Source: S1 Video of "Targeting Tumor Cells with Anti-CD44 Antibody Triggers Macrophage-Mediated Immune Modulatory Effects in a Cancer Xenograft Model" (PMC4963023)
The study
The authors examine how RG7356, an IgG1 antibody against the constant region of the cell-surface receptor CD44, acts on human breast tumor cells, using mouse xenografts and co-cultures of tumor cells with macrophages.

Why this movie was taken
It is the anti-CD44 condition of a live-imaging co-culture assay; a companion movie shows the isotype control. Human macrophages, grown from blood monocytes with M-CSF and then IL-10, are labeled with CMTMR Orange (shown in yellow). Tumor cells are labeled with CMFDA Green (shown in green), incubated with 10 µg/ml antibody for 30 min, washed, fixed with paraformaldehyde, added onto the macrophages and spun down just before imaging. The tumor line is most likely MDA-MB-231, but the caption does not say. Single panel, no printed clock or scale bar. The methods give one image every 30 min for 10 h, which does not fit the file's 70 frames, so the frame interval is uncertain.

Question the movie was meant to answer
How do macrophages and antibody-coated tumor cells interact over time, and do the position, number or appearance of the green cells change?

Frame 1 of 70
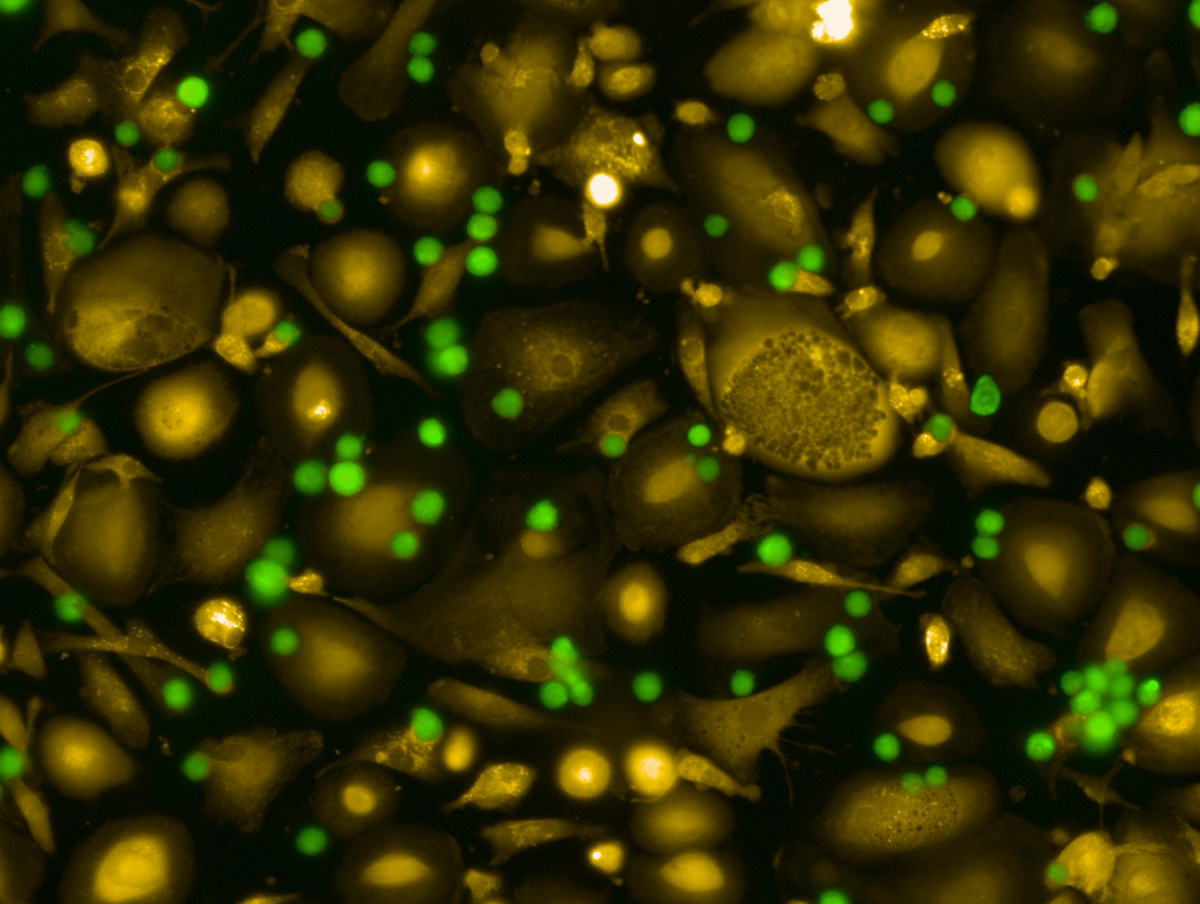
This is an assay of antibody-dependent phagocytosis. Macrophages matured in M-CSF and then IL-10 typically carry abundant Fcγ receptors. RG7356 bound to CD44 on a tumor cell leaves its Fc tails exposed; when these cluster the receptors, Syk signaling normally drives actin to push a membrane cup around the target, and the sealed phagosome then fuses with lysosomes. Because the tumor cells are fixed, they cannot crawl, divide or respond, so directed displacement should come from macrophages pulling or carrying them, apart from passive drift. Loss of CMFDA signal inside a macrophage could mean digestion, though acidification and bleaching also dim the dye.

At the start, the macrophages form a dense, varied layer of broad, thinly spread cells with thick centers, slender elongated cells and small round ones; one very large cell is packed with vacuoles. The tumor cells are mostly still discrete, smooth spheres, scattered singly or in small groups, with one larger cluster. Many already touch or overlie macrophages, as expected after spinning down. A few are dimmer, including one with a CMTMR rim beside a rounded macrophage, perhaps an early cup or a completed uptake. Overlap in this projected view cannot separate attachment from engulfment, so most contacts are best read as binding opportunities.

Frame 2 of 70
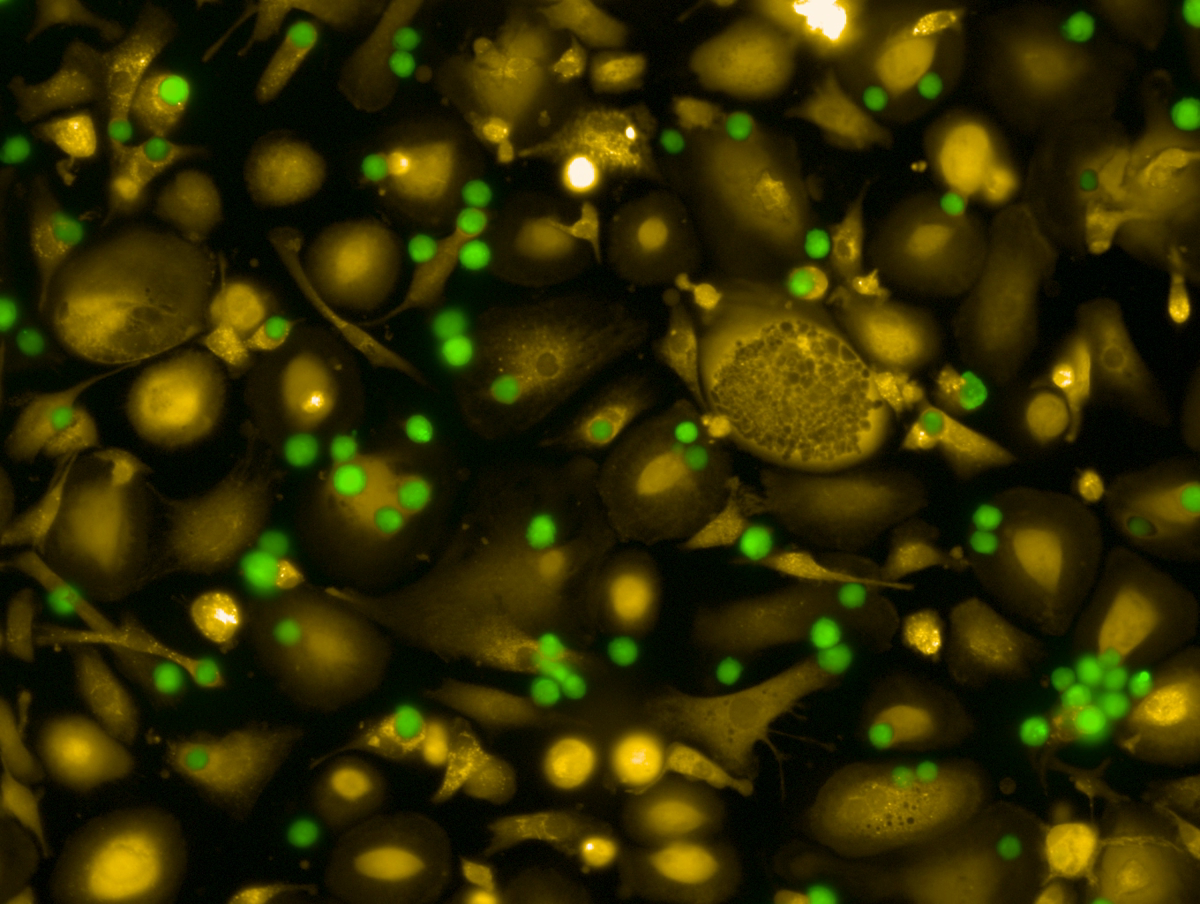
Macrophages are now engaging the tumor cells they touch. The whole field has shifted slightly, so only relative movement counts. The broad macrophage contacting several tumor cells has redrawn its thick cell body into lobes that reach them and hug their edges. Another has sent its dense center out to a tumor cell at its margin, and a slender cell has pushed its tip around one in a short chain. This fits local actin-driven cup growth, probably from Fcγ receptors meeting clustered RG7356, although this movie alone cannot show that the antibody is required.

Uptake looks further along elsewhere: one elongated macrophage now encircles a dimmer tumor cell, and near the opposite margin two tumor cells have dimmed sharply within macrophage outlines, one in a dark, vacuole-like space. Changing depth or phagosome acidification could explain that faster than digestion. The CMTMR-rimmed tumor cell noted earlier is no longer visible beside its macrophage; its fate is unresolved.

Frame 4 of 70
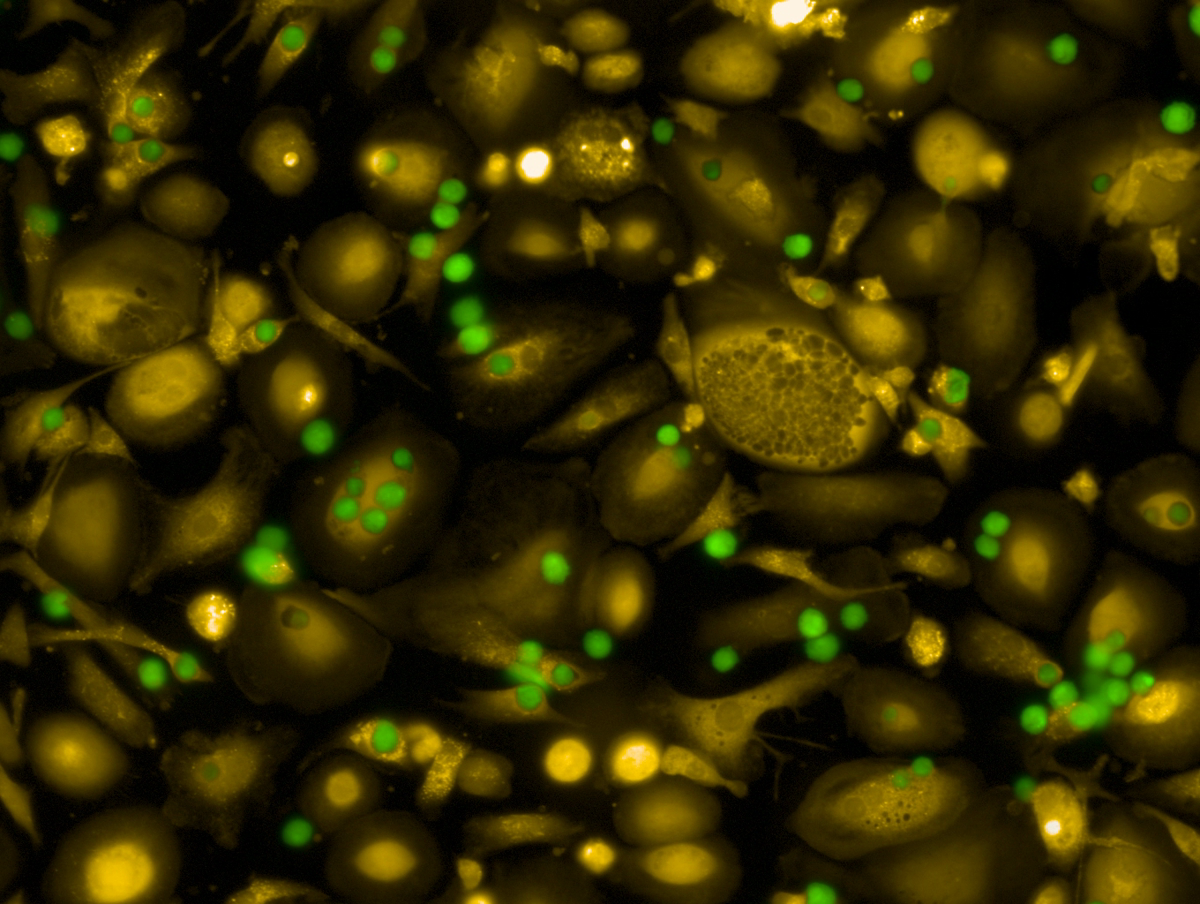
Uptake is now moving from attachment to internalization across much of the layer. The broad macrophage that had been hugging several tumor cells has drawn five into its thick center and pulled its lobes into a compact oval. Fixed targets cannot crawl in, so the macrophage must be doing the work, probably by cup closure followed by inward transport toward the nucleus along microtubules. Other macrophages take in single targets. The clearest is a small macrophage above the giant cell, whose CMTMR-labeled body closes into a complete ring around its target by frame 3. One tumor cell at the margin of a large macrophage entered a dark, vacuole-like space within one frame, and a slender macrophage has reached into the big cluster and claimed an edge cell.

Internalized cells look dimmer and often smaller, and the one inside the elongated macrophage has nearly faded out, while loosely attached neighbors stay bright. That selectivity argues against simple bleaching. Phagosome acidification is a likely cause, since fluorescein-type dyes such as CMFDA lose brightness at low pH; digestion of crosslinked cells should be slower. The rounded macrophage whose rimmed target had dropped from view now contains a small CMTMR-bright body, so that target was probably swallowed and is already compacting.

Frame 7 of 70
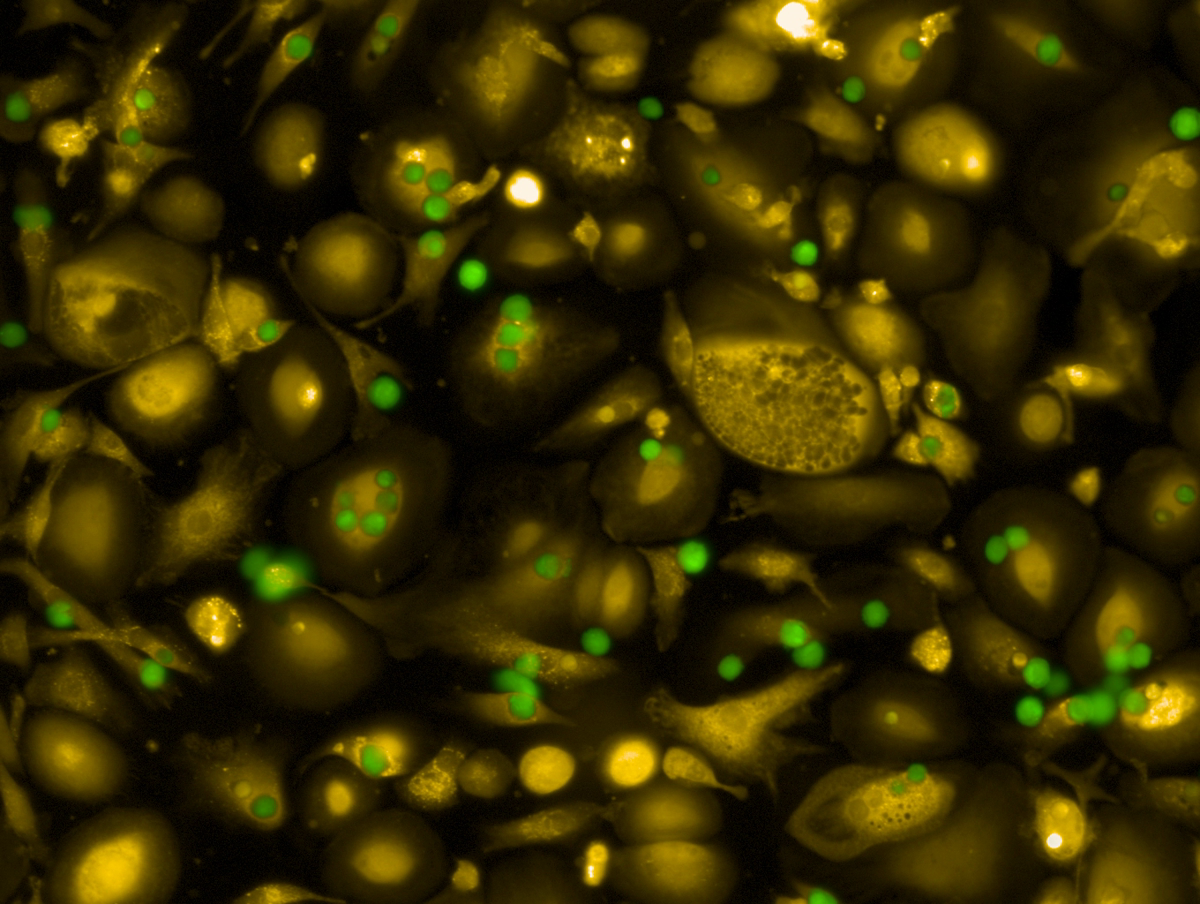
Macrophages are now taking up targets one after another, while the earliest phagosomes mature. The central macrophage that already held one tumor cell has drawn the two at its edge toward its nucleus, and a rounded macrophage has gathered two from the nearby chain beside its first. At the lower left, a macrophage has pulled in a nearby tumor cell, which dims. A slender macrophage has stretched a process to a tumor cell beside its neighbor and drawn it away, still bright.

Dimming is asynchronous: one of the five clustered targets dims a frame after the last note, whereas another tumor cell on a thin macrophage stays bright until the final frame. This fits each phagosome acidifying on its own schedule.

The fading target in the elongated macrophage has become a smaller, CMTMR-bright body. The one in the dark vacuole takes the same course: it shrinks to a small, CMTMR-bright sphere at the edge of the space as the space closes around it. The single target in the small macrophage above the giant cell has also condensed. Because the host macrophages stay sharp, this shrinkage now looks more like real compaction than focus, probably fluid loss and early breakdown, with CMTMR entering through vesicle fusion.

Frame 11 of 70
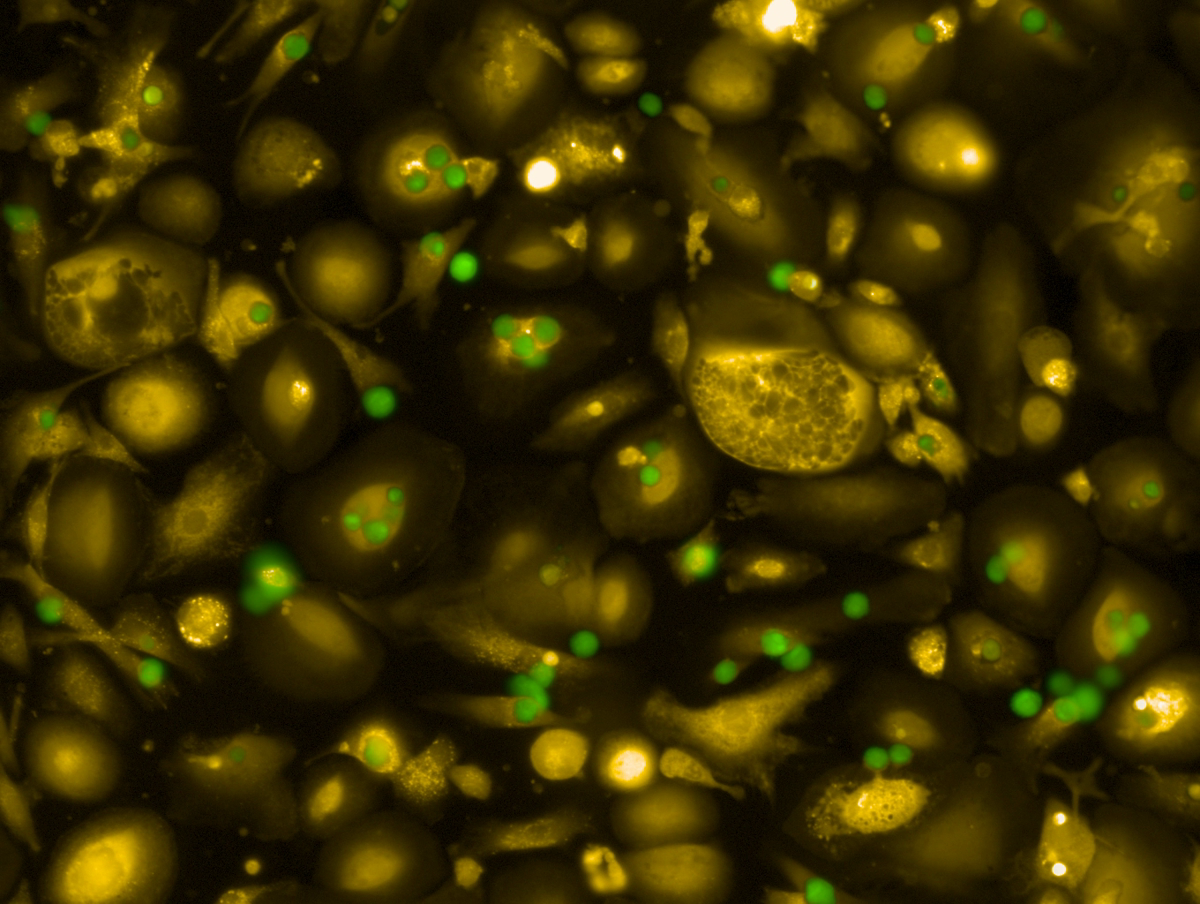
Capture, inward transport and phagosome maturation are now running side by side, and one macrophage that carried prey collapses. Below the lower-right cluster, a large macrophage with two tumor cells on or in its upper border pulls in its broad skirt over frames 8-11, shrinks to a granular body and leaves speckles around it, probably by dying. Both tumor cells are left outside, and the dimmer one regains full brightness within two frames. Its dimming was therefore not digestion; recovery from acid quenching would fit, although coming out from behind the cell body could do the same.

Beside the cluster, a macrophage takes a bright target from its margin into a clear space in its body; soon after, the target turns smaller and dim within one frame. In other cells, fluorescein-based measurements put phagosome acidification at 5-30 minutes [PMC2699028], which could fit such rapid dimming if these frames are minutes apart. In the broad, thin macrophage at the center, a target fades to a small compact body.

The central macrophage has packed its targets near the nucleus, and the one above the lower-right cluster has drawn in three. Capture is not always quick: a slender macrophage shortens onto a bright tumor cell, and a small rounded one holds another at its surface, neither clearly internalized.

In the giant vacuolated macrophage, which shows no tumor cell, the small vacuoles give way to fewer, larger ones, probably by fusion or swelling.

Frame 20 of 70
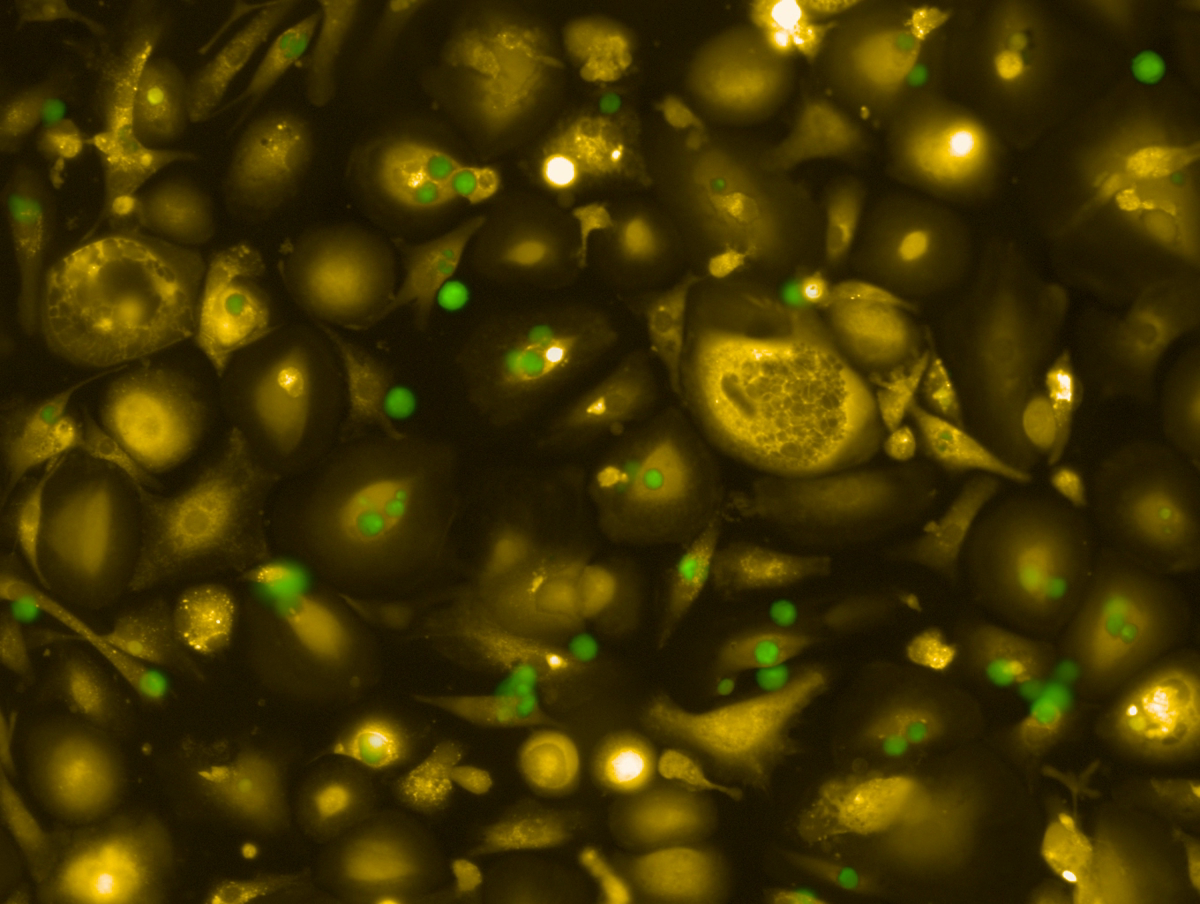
Prey is now changing hands and several stalled captures resolve. The two tumor cells left outside the collapsed macrophage at the lower right are taken over by the thin macrophage above, which draws both from its margin to beside its nucleus; the granular corpse stays put. Antibody on the targets presumably still offers Fc tails to the second phagocyte.

The small rounded macrophage that held a tumor cell at its surface has spread into a spindle, and the target now lies smaller within its outline, consistent with slow cup closure. Below the giant vacuolated cell, an elongated macrophage has drawn an outlying tumor cell along its length toward two others. Near the lower-right cluster, another macrophage has pulled an edge cell toward itself.

Phagosomes within one cell still mature separately: in the macrophage holding two targets below the giant cell, one fades while the other stays bright. A compact CMTMR-bright spot appears beside the clustered targets in the central macrophage, perhaps fused lysosomes or a condensed phagosome. Two tumor cells beside slender macrophages remain bright and apparently external, so contact alone does not ensure uptake.

In the giant cell, vacuole enlargement has not continued generally; one elongated space has opened, possibly by local fusion. In the upper-left broad macrophage, by contrast, many vacuoles have been giving way to a large central space.

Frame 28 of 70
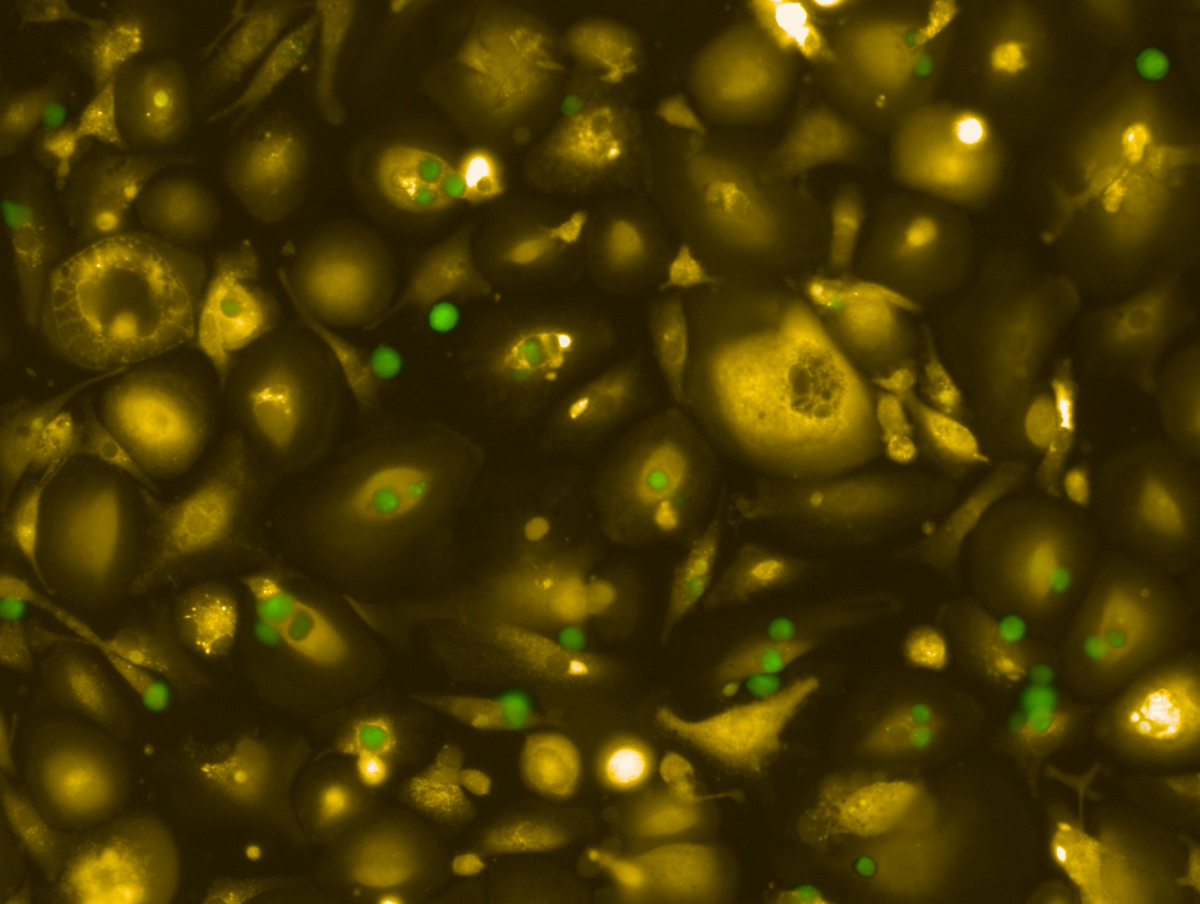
Degradative stages now dominate the older phagosomes while some late uptake continues. The dim targets in the slender macrophage beside a free tumor cell fade almost completely, whereas that neighbor loses little brightness, so most of this loss follows internalization rather than bleaching. In the central macrophage, the tight group dims further as CMTMR-bright bodies collect around it, consistent with lysosome fusion.

Late capture is clear in the lower-left macrophage: one target from the blurred clump at its edge enters its thick body and dims, while others stay outside. Above the giant cell, the small macrophage that still carries its first prey as a compact, very CMTMR-bright body rides over a second tumor cell, which then shrinks and dims beside it. Digesting one target has apparently not stopped it from working on another.

A very bright, round CMTMR body, probably a dying macrophage, reaches the macrophage holding three targets and a small macrophage at its edge, and deforms there. This could be early efferocytosis, but internalization is not shown.

The giant cell's vacuole field contracts to a small cluster and its elongated space disappears, so the vacuolation appears reversible, perhaps through membrane recycling and fluid release.

